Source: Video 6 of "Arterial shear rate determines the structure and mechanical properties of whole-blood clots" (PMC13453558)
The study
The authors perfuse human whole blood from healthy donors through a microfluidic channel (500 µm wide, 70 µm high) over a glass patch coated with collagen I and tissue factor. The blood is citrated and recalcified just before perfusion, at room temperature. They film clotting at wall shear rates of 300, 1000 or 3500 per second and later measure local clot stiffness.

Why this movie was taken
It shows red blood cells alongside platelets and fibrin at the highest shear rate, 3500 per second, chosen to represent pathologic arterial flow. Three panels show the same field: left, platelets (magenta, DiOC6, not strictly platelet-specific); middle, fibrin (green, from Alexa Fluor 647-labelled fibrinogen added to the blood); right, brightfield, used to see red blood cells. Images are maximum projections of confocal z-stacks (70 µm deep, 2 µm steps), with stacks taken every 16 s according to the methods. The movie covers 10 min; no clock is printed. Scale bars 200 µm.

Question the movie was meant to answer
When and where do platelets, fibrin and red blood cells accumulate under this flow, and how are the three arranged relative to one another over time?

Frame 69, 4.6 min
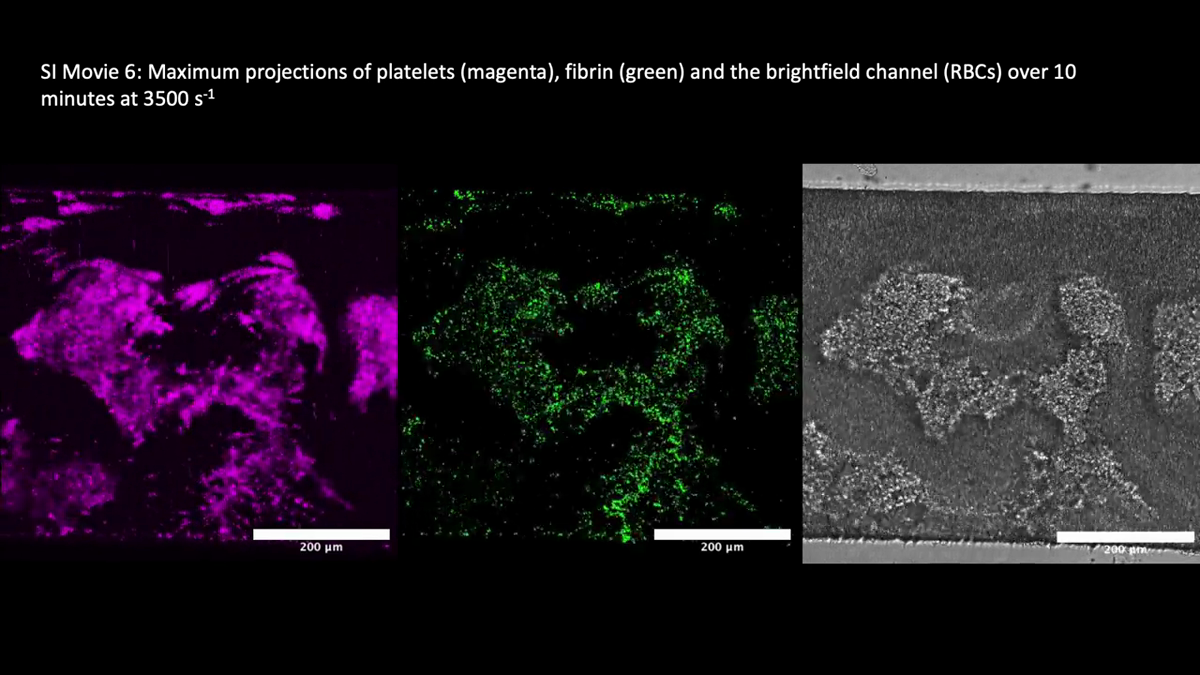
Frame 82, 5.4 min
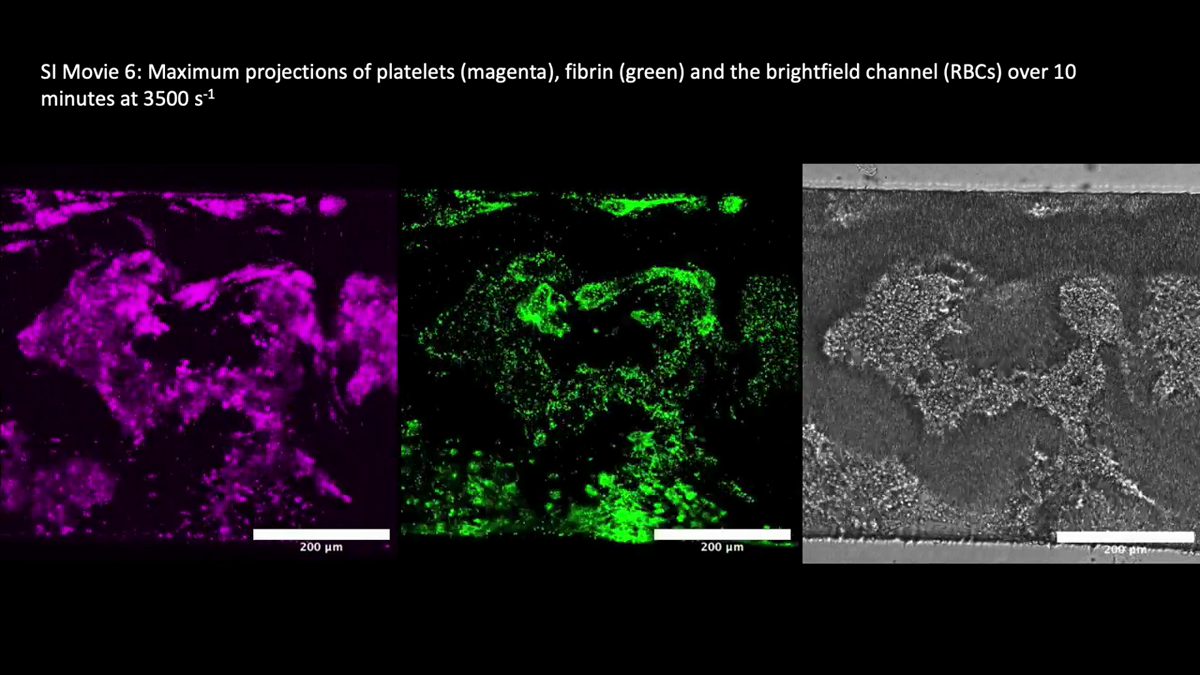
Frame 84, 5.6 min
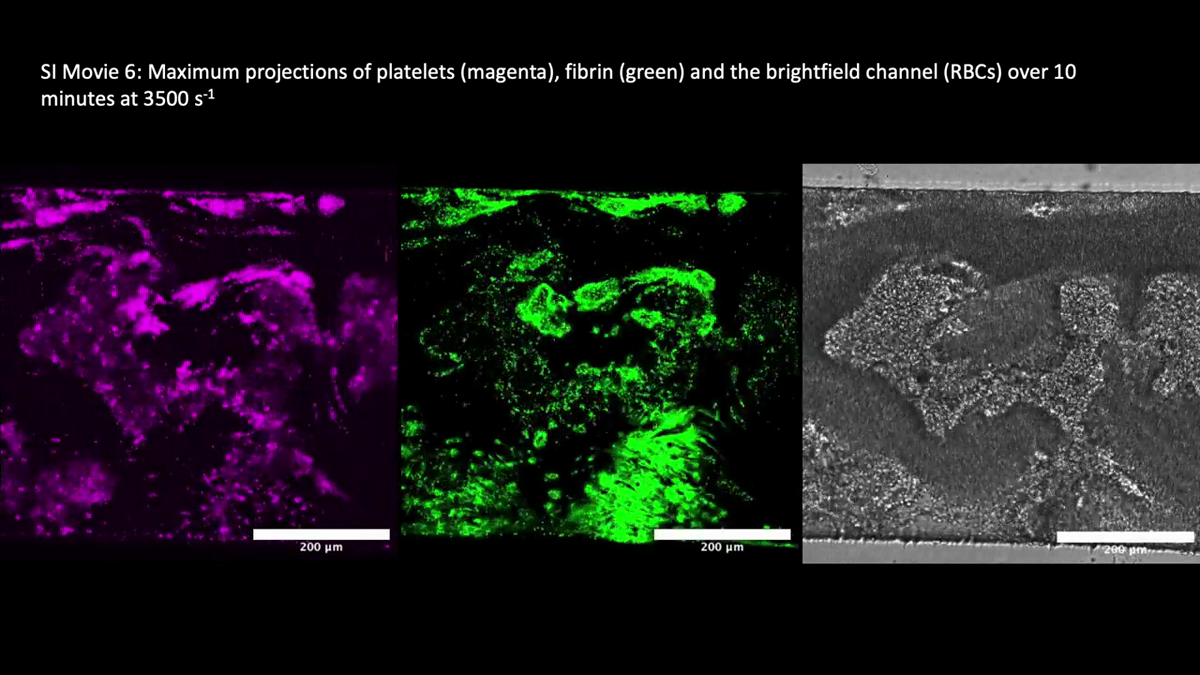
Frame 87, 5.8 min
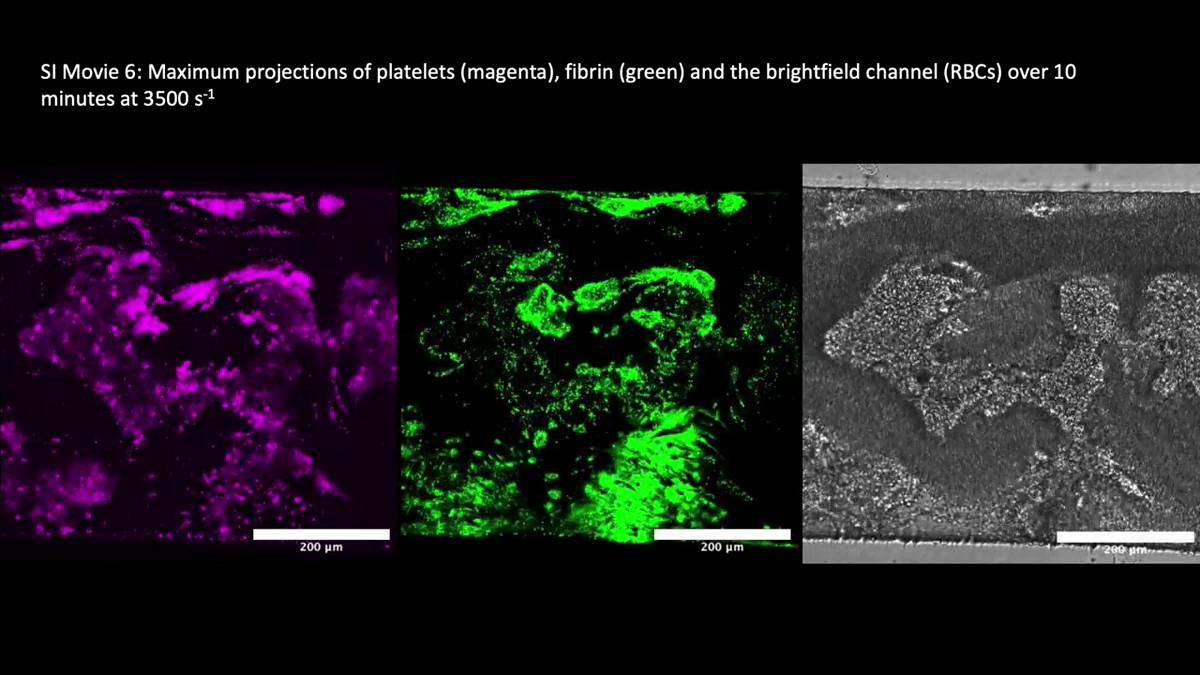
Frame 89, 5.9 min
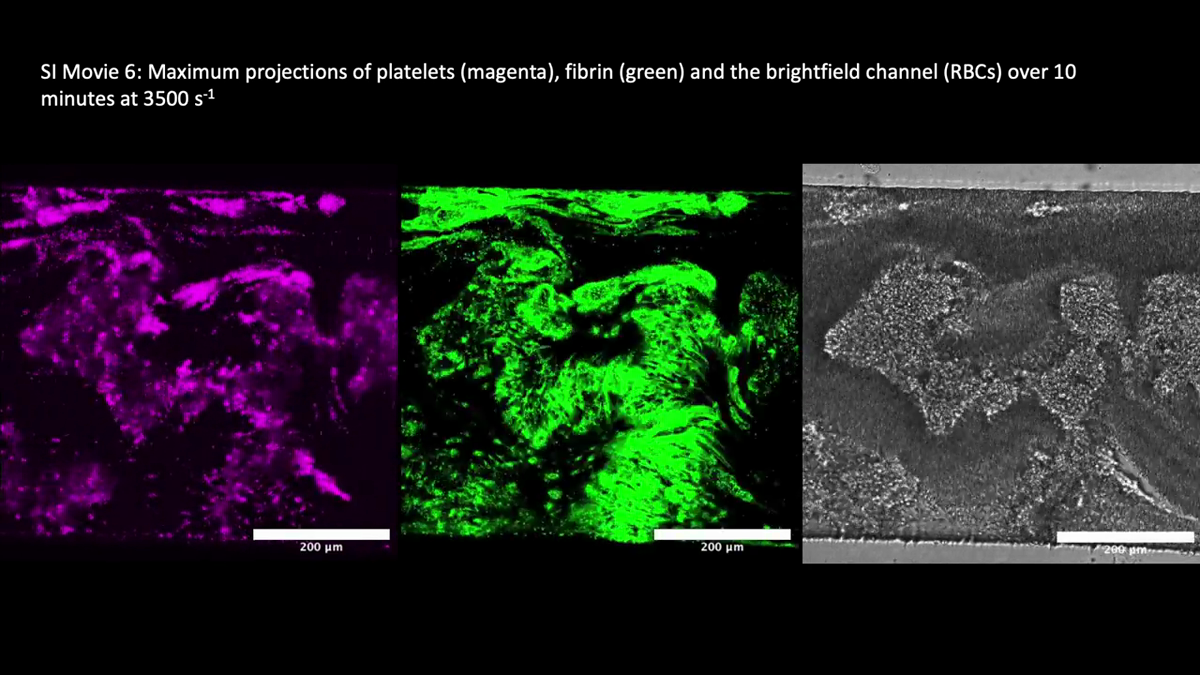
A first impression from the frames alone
Both labels fade in the platelet masses before and during the first fibrin burst. Seen: between about 4.0 and 5.8 min DiOC6 dims over the older wall-side mass and then over much of the horseshoe, and the fibrinogen puncta there also become sparser and dimmer, while coarse brightfield outlines stay. The wall-side mass fades first, and fibrin sheets then appear early in that part of the clot. Known: DiOC6 accumulation depends on membrane potential, and platelets turning procoagulant lose mitochondrial potential, expose phosphatidylserine and can down-regulate αIIbβ3. Inference: the joint dip may mark a wave of procoagulant conversion that prepares thrombin generation, so the 'platelet' channel would partly report platelet state, not number. Against it: the pocket-corner clumps and crest stay bright yet gain fibrin early, and signal partly returns at 6.6 min. Bleaching, light scattering or platelet loss could give the same fading.

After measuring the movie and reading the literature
Platelet dye fades in place as fibrin begins
In one fast-flow clot, the platelet dye and the faint fibrinogen dots dimmed inside large clumps whose brightfield outline stayed put, mainly in grainy parts without fibrin, but the movie cannot show whether platelets were lost, hidden or changed state.

The cause of this fade cannot be tested with the files available: there is no raw z-stack, platelet antibody, annexin V or potential dye, and the sharp event is one interval in one clot.

What is seen is solid. The mass near the lower wall loses a fifth to a quarter of its net DiOC6 signal per stack from its first full appearance, fibrinogen falling with it, then levels off. The horseshoe and right-edge mass decline slowly and then drop sharply between stacks 81 and 86. Of 193 platelet-positive tiles, 89 faded, 47 were intermediate and 57 were spared. Brightfield outlines and grain hardly change. In 41 fibrin-free faded tiles DiOC6 fell to 0.45 and fibrinogen to 0.69.

A general exposure change is excluded, because crest and top-wall deposits stay bright in the same stack. Bleaching is unlikely for the step: loss is not ordered by age, though age is confounded with fibrin, and the 1000/s movie shows no dip. It may contribute to the wall-side decay.

Does fading mark platelets preparing thrombin? In time, heavy fibrin follows the fade in 146 of 192 tiles, which fits. In space it does not: fade and fibrin times are weakly negatively related, and of 20 tiles already rich in fibrin at stack 81, 14 kept their dye and one faded. Among tiles with little fibrin, 21 of 63 faded and 8 of 14 spared ones became fibrin-rich by stack 91, too few to separate. A diffusible effect remains possible.

Fading is stronger where brightfield is grainy, even with fibrin or brightness held fixed (partial -0.40 and -0.31). I therefore favour platelet loss or rearrangement, or hiding by packed red cells, with fibrin-coated parts spared. Several results go against that: coverage does not fall (54.3 to 54.7%), much of the pattern persists, grain does not rise at the step, and both labels fall equally at the wall. A focus shift or scattering is nearly as likely; the wall edge moves, but only one to three pixels and gradually. The bright-spot control did not settle it.

The source paper reports detachment before fibrin in 6 of 16 clots at 3500/s and plots a coverage dip. Its coverage measure would miss the dimming here. No comparable movie repeats it (0 of 2, both at lower shear). Known work supports synchronous ballooning within aggregates and integrin down-regulation; my searches found no report of this joint fade. What remains is a caution for this clot: DiOC6 brightness and platelet area can part company.

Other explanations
1. Procoagulant conversion (about 25%), untested. FOR: heavy fibrin follows the fade in 146 of 192 tiles; shape persists while both labels fall; DiOC6 falls most; integrin down-regulation and within-aggregate synchrony are known. AGAINST local seeding of fibrin: fade time versus fibrin time rho -0.17; tiles that kept more dye had more fibrin at stack 91 (rho 0.41); of tiles with little fibrin at stack 81, 21 of 63 faded and 8 of 14 spared ones gained heavy fibrin by 91, a non-significant difference (P = 0.15). The known ballooning synchrony is within, not between, aggregates, whereas here separate masses dim in one interval. A soluble product acting elsewhere is not excluded.
2. Optical loss by focus shift, chip deformation or scattering (about 30%), untested. FOR: near-synchronous step across masses of different age; two distant wavelengths; upper wall edge moves. AGAINST: the wall moves only 1-3 px, gradually from frame 61, and the lower wall hardly; crest, pocket clump and top wall stay bright in the same stack; about half of bright spots chosen at stack 81 keep contrast (38 of 79 persistent). Depth differences could reconcile this.
3. Photobleaching (about 5%). AGAINST: loss is not ordered by exposure: 0.38 at age 4 stacks, 0.91 at age 8; Video 5 brightens throughout. FOR: near-exponential wall-side decay; 1-6% per stack drift in Video 4. The oldest tiles also carry fibrin, so age is confounded.
4. Exposure or display change: excluded as sole cause by unchanged structures in the same frames.

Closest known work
Nearest opened: PMC13453558 (source). Same assay, shear and time window; reports coverage loss by detachment before fibrin. Left as new: intensity falls inside masses at near-constant coverage, with fibrinogen puncta, in one clot.
PMC5459805 (opened, passages): thrombin-dependent synchronised ballooning within but not between aggregates on collagen, mostly without flow; DiOC6-stained blood at 1000/s imaged with annexin V after flow. No live DiOC6 fade in the passages read.
PMC8910683 (opened, passages): review of delayed procoagulant change and GPIIb-IIIa down-regulation; plausibility only.
Not opened, abstract openings only: PMC9604507 (reversible αIIbβ3 and thrombus instability), PMC7368055 (platelet-primed contraction then fibrin under flow), PMC2861630 (FXa, thrombin and fibrin(ogen) on thrombi).

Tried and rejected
Pre-blood glass spots as focus reference: contrast vanishes once blood arrives (14.8 to below 1), so no focus test. Bright spots chosen at stack 86 seemed unchanged; chosen at 81 only about half keep contrast, so the first result was selection bias. Early-fibrin tiles defined through stack 86 (0.94 versus 0.60) overlap the fade itself, so they were redefined at stack 81. Tile-mean fibrinogen in loosely fibrin-free tiles (1.03) was contaminated by fibrin; strict tiles give 0.69. Only 3 strictly fibrin-free tiles were spared, too few for a control. Per-stack triangle threshold was unstable. Video 1 area loss could partly reflect a shift of the rendering.

